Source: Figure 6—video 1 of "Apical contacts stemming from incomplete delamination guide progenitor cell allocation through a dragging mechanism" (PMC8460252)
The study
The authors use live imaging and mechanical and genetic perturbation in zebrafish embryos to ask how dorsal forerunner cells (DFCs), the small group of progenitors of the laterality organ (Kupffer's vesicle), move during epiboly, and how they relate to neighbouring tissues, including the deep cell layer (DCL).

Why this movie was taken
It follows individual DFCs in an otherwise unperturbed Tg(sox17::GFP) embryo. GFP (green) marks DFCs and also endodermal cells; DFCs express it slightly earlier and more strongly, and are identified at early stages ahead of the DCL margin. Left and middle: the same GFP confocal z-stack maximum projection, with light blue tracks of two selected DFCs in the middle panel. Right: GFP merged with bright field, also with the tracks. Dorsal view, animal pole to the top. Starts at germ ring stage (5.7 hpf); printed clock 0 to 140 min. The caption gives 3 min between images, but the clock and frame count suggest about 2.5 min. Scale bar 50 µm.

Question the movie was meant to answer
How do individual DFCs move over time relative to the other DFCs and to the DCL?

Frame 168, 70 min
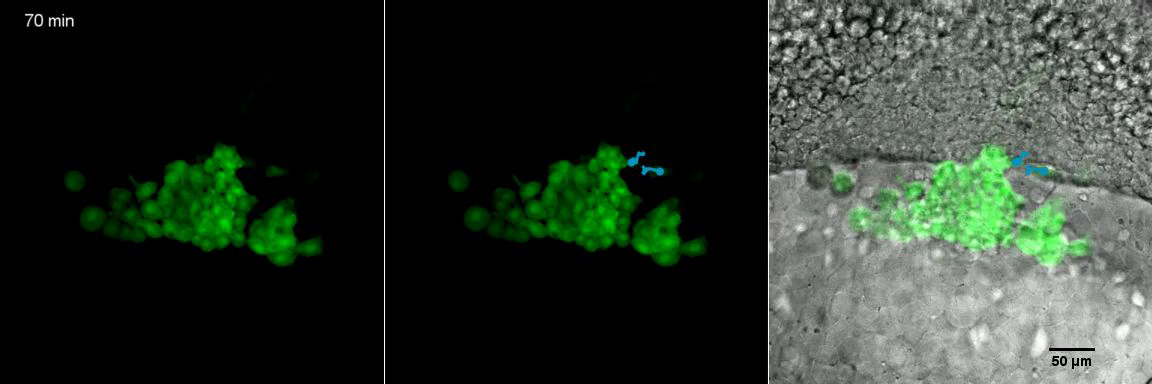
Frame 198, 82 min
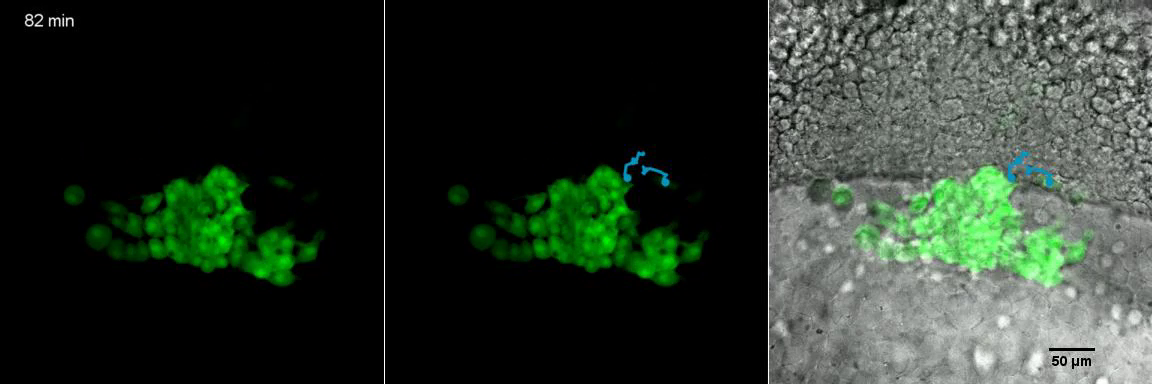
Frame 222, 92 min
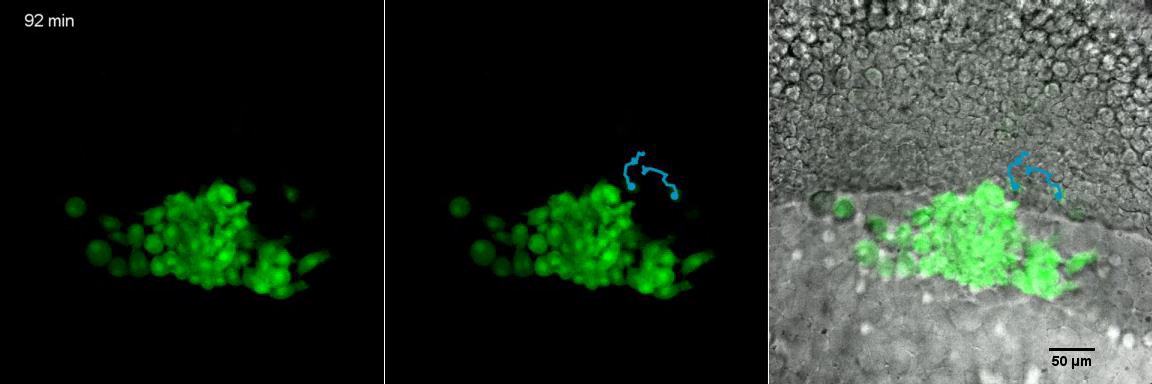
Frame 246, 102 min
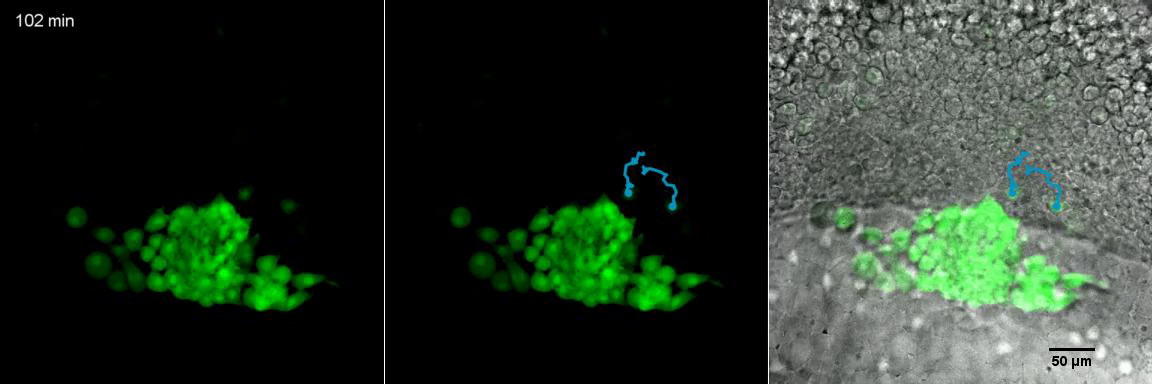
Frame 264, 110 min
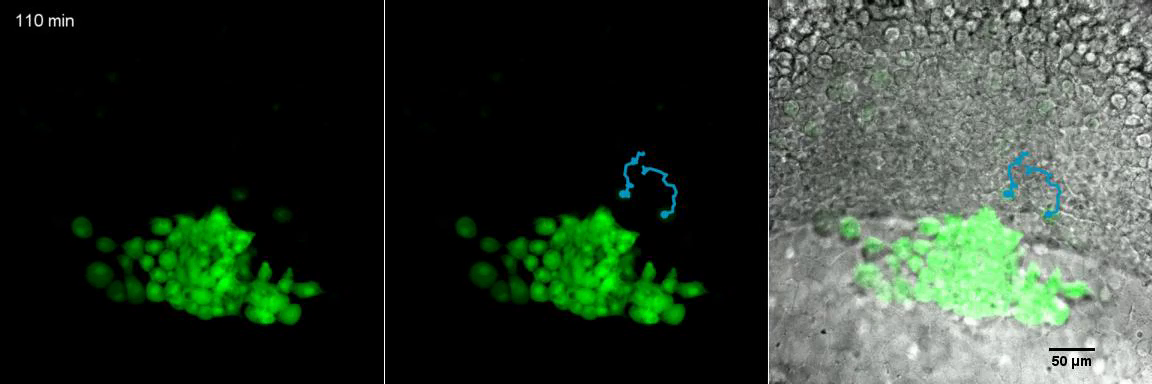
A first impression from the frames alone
An untracked third dim GFP cell appears to travel in parallel with the spindle stray at a near-constant spacing. Seen, at low contrast: a dim GFP cell lies farther out along the DCL edge from about 47 min. The spindle stray slides toward it at 65-75 min. From about 75 to 107 min the two seem to move vegetally and outward together, roughly 30 µm apart by eye, and then the outer cell fades from view. Inference: if the spacing is real, the spindle cell's sideways drift is shared by another GFP cell. That suggests carriage by a common deeper layer, or a contact between the two cells, and weakens the notes' reading of solitary crawling. The bright-field deep cells used as the comparison may lie at another depth.

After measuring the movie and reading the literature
Stray cell's dim neighbour follows the tissue edge
In one zebrafish embryo a faint third green cell does lie beside a wandering progenitor cell, but it stays near the advancing edge of the deep cell layer while the wanderer first slides towards it and then drops behind, so the two are not seen to travel together at a fixed spacing.

During zebrafish epiboly most dorsal forerunner cells travel ahead of the deep cell layer, but some detached ones are swallowed by it. The first reader saw a dim GFP cell beside one stray and asked whether a common layer, or contact, moved both. Everything below concerns one pair in one embryo. Depth, membranes and yolk nuclei cannot be tested in this file.

The dim cell is real. It is tracked in the track-free GFP panel in every stack from 25 to 107.5 min, and a matching spot is there from 0 min; early on it briefly merges with a neighbouring forerunner subcluster, so its origin is uncertain. The paper's Figure 6B shows it unmarked.

Travel together at constant spacing is not confirmed. The distance falls from about 54 µm at 67.5 min to 28 µm at 90 min. In the reader's favour, it then stays at 28-33 µm for 17 minutes. But the joining line swings from sideways to mostly vegetal. From 75 to 107.5 min the dim cell goes 57 µm vegetally and 12 µm medially, the stray 42 µm vegetally with almost no net sideways shift. Their steps are uncorrelated (15 steps), excluding strong coupling only.

The sideways slide at 60-75 min is seen in the stray alone, led by a tapered process. No comparable lateral flow was found in nearby bright-field texture, within a one-pixel resolution. Active crawling is the inference. Afterwards the stray moves vegetally at about tissue speed. It drifts laterally again after the dim cell has nearly vanished.

The dim cell lies about 5-12 µm inside the layer's edge, by eye, in the 18 stacks inspected. It outpaces the texture behind it in three of four time bins, and the edge's own speed was not measured, so I say it follows the edge, not that tissue carries it. The paper's criteria would class a sox17 cell there as endoderm; that identity is inferred.

No GFP bridge appears in 19 of 19 stacks, though a thin one would be missed. In Figure 4-video 3 one detached cell also slides laterally and enters the layer with no visible partner, close to the field edge.

Against my reading: the stray points processes towards the dim cell, and later towards its last position, and the other tracked stray, without such a neighbour, went medially. Attraction or contact inhibition stays open at about one in ten; boundary repulsion of forerunners is published. The authors' gap43-RFP stack could decide.

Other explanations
1. Sideways drift carried by a common layer: about 8%. For: both cells move vegetally; they keep 27.5-32.6 µm at 90-107.5 min. Against: opposite mediolateral direction during the slide, uncorrelated steps, different speeds. A deeper layer with local shear cannot be tested. 2. Physical tether: about 5%. For: process pointing at C3 at 67.5 and 80 min; late plateau in spacing. Against: no GFP bridge in 19 of 19 stacks at 65-110 min (minimum on the line 0-0.3 counts; dark gap 6.6-20 µm from 67.5 min); a thin process below display threshold would be missed. 3. Attraction to, or contact response with, C3: about 12%. For: process direction, approach, rounding and loss of lateral motion near 90 min; a further process at about 115-117 min points lateral-vegetal, roughly to where C3 was last seen; the other tracked stray, with no such neighbour, went medially. Against: one pair, contact unresolved, lateral drift without a visible partner in Fig 4-video 3. 4. C3 a DFC shed from the right subcluster rather than endoderm: compatible with the main reading; signals touch at 15-22.5 min; untested. 5. Noise or overlay artefact: under 2%; C3 is in the track-free left panel in every stack at 25-107.5 min. The remaining few per cent is unassigned.

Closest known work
Nearest is the source itself, PMC8460252 (opened): same embryo, same stray escaping into the DCL, detached DFCs moving erratically, endoderm inside the DCL margin. What is left: only the path of one unmarked dim cell relative to the stray. PMC4958335 (opened, passages): DFC protrusions are bounced back by neighbouring non-DFC cells; loss of Eph/ephrin signalling lets DFCs escape and involute; 0 of 14 WT siblings showed escape; no companion cell. PMC13174448 (opened, passages): Met promotes persistent endoderm migration; sox17:GFP labels endoderm and DFCs. Leads seen only in its reference list, not opened: LaBelle 2025 (PMC12723011, endodermal contact inhibition of locomotion) and Pézeron 2008 (endodermal random walk).

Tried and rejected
Automatic DCL margin from dark-band minima drifted into the tissue; margin distance is by eye. First automatic spindle track jumped to the cluster; component tracking is used instead, valid 70-125 min; positions before 70 min come from the authors' track heads and peak detection. Bridge search negative in 19 of 19 stacks, blind to thin processes. Step correlation negative but n = 15. Not run: tracking of other dim sox17 cells as controls, and quantified tracks in the other movies. Searches did not return the contact-inhibition or Prex1 papers.

